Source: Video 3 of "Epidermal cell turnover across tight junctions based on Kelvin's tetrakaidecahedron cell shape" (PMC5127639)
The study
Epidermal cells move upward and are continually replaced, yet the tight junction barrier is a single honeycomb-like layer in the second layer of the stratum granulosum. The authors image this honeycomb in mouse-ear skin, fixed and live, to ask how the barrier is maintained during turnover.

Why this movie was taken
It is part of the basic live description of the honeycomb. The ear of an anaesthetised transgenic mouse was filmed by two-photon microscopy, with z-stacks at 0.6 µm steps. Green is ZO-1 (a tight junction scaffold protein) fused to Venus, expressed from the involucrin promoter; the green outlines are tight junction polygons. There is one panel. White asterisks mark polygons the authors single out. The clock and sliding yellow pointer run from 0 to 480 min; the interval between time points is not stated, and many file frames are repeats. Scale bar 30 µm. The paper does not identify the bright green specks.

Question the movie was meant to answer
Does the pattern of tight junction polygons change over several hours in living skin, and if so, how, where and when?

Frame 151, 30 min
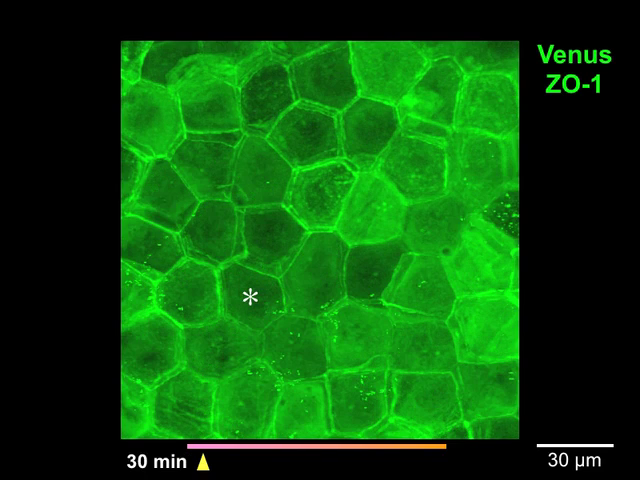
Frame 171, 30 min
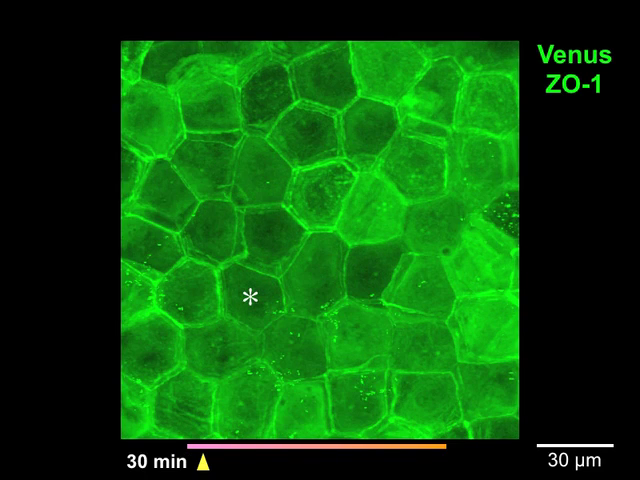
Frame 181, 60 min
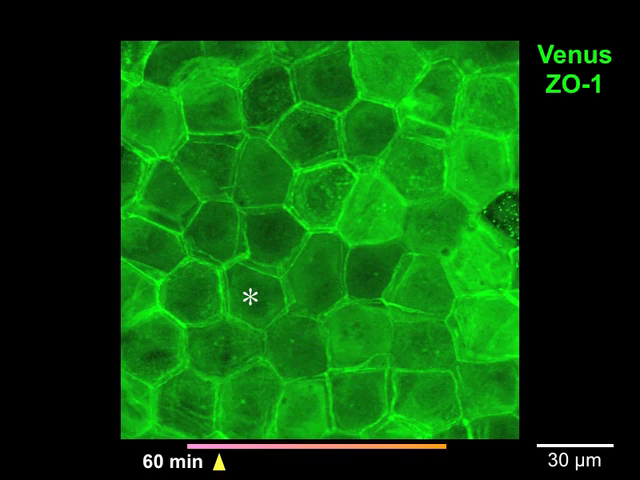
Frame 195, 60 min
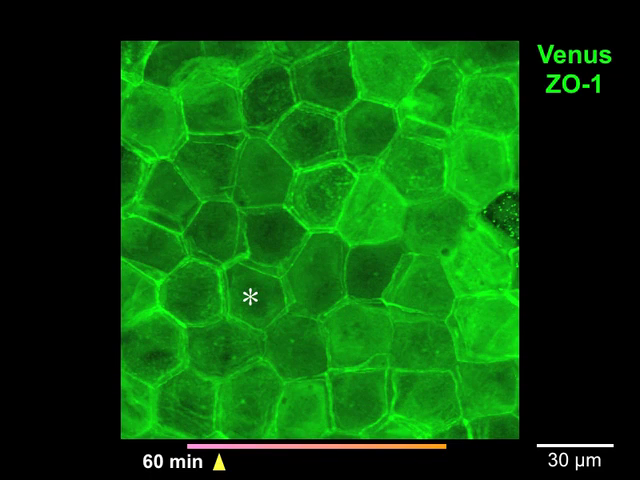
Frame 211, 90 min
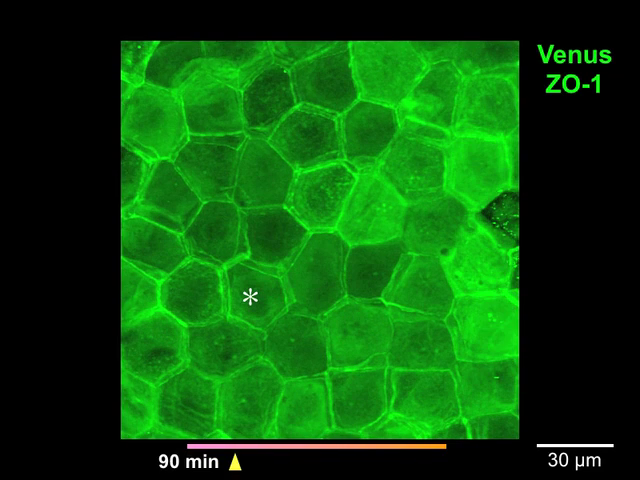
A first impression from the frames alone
A second ZO-1 outline comes up on several sides of one cell within about an hour while the first outline stays. Frames: the outline is single at 30 min. At 60 min faint extra Venus-ZO-1 lines appear on the left, top, right and lower left, and by 90 min they form a nearly continuous second polygon 2-3 µm from the first, which does not fade. Knowledge: a departing cell has to be replaced in the seal without opening a gap. Inference: the cell probably builds a successor belt along most of its perimeter at once, rather than extending it from one corner. Full closure and depth are not shown.

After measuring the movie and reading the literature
A second seal outline forms beside the first
In living mouse ear skin, the one marked cell in question gains second tight-junction lines on three of its six sides within about an hour while the first lines largely stay, an event of the kind the source paper already labels and explains, but the movie cannot show that these lines are one new belt made all at once.

What cannot be tested comes first. The movie is a projection sampled every 30 minutes, so the depth of the lines, their ownership and their order within half an hour are unknown.

What is seen, in one cell: between 30 and 90 min second ZO-1 lines come up on three of six sides, top, left and right, 2.6-2.8 µm from the first. Top contrast rises 15, 35, 50 grey levels and left 28, 42, 55. The right side is weaker, and a check on its speck-free half found no separate peak. The lower-left line was already the main peak at 30 min and only brightened, the upper left was already double, and the lower right never clearly doubled. The reader's description is therefore partly right. The first outline lasts to the end on the top and left, though the left dims from 102 to 59.

Controls: one of 18 other edges gained a lasting second line, so this is not a field-wide tilt or ghost; the field autocorrelation agrees. But that one edge belongs to the right neighbour, which gains lines on its left, then right, then bottom over hours. Some lines credited to the marked cell may be the neighbour's, and that neighbour looks sequential. Contrast is also uneven along single sides at 60 min. The all-at-once inference is possible, about 40%, not shown. In the second marked cell, lines appear on several sides within one interval, without a first outline.

The new lines lie inside the old on the left but outside it on the top and right. A 3 µm sideways shift fits, yet with two free numbers for three measurements, and neighbour lines or local slope are live alternatives; polygon vertices differ by about 4 µm in height in the paper's own example.

The paper already owns the event. The title card and asterisk mark new polygons, the text describes a new polygon beneath a retained old one, Fig 1F draws a closed second polygon at 60 min, Video 4 shows it in one more cell, and fixed tissue gives claudin-1 and angulin-1 at interior lines. A later study of the same mice reports new junctions alongside and slightly below old ones.

I give about 75% to new-junction formation for this cell column. The observation is partly confirmed, the interpretation partly supported, and the finding is in the source paper. What remains, timing per side and a sideways offset in one cell, is a weak lead.

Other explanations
1. Some lines are the neighbours' (about 0.3, can coexist with the best explanation). For: the right neighbour gains a line inside its shared left side by 60-90 min, inside its right side between 90 and 210 min, and its bottom is double by 450 min; the new right and top lines lie in neighbours' territory. That neighbour would then be changing side by side over hours, contrary to the all-at-once reading. Against: the shared upper-left side of that neighbour shows no lasting doublet. 2. Both outlines already present, revealed by tilt or focus (about 0.12). For: lower-left line and faint traces at 30 min; Fig 1 supplement 2 shows vertices of one polygon differing by about 4 µm in height. Against: 17 of 18 other edges gain no lasting line, and on the neighbour's far side the new line lies to the left of the old one, opposite to the marked cell's right-hand shift. No z-stack, so not excluded. 3. Motion ghost (under 0.02): no field-wide side peak. 4. Fast spreading from one end or corner: not excluded; uneven contrast along sides at 60 min would fit.

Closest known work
PMC5127639 (opened; the source): same event and explanation; draws the new polygon nested. PMC6565750 (opened; same ZO-1-Venus mice): new TJs form alongside old ones at slightly lower Z, nerves being pruned there typically within an hour; per-side timing not in the passages read. PMC3273471 and PMC9027054: search abstracts only, not opened. Left as new: only per-side timing and the sideways offset, in one cell, both uncertain.

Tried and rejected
Motion ghost: rejected. A concentric second polygon: does not fit signed offsets. My earlier claim that four sides rise from nothing together: withdrawn to three, because the lower-left line pre-exists. My earlier claim that one rigid shift argues against neighbours: withdrawn, since the right neighbour also gains lines. Right side at 120 min and lower right at 0 min: unusable, specks. Second-asterisk left-side profile: failed to register the visible line, so only top (29 to 48) and bottom (44 to 64) are measured.

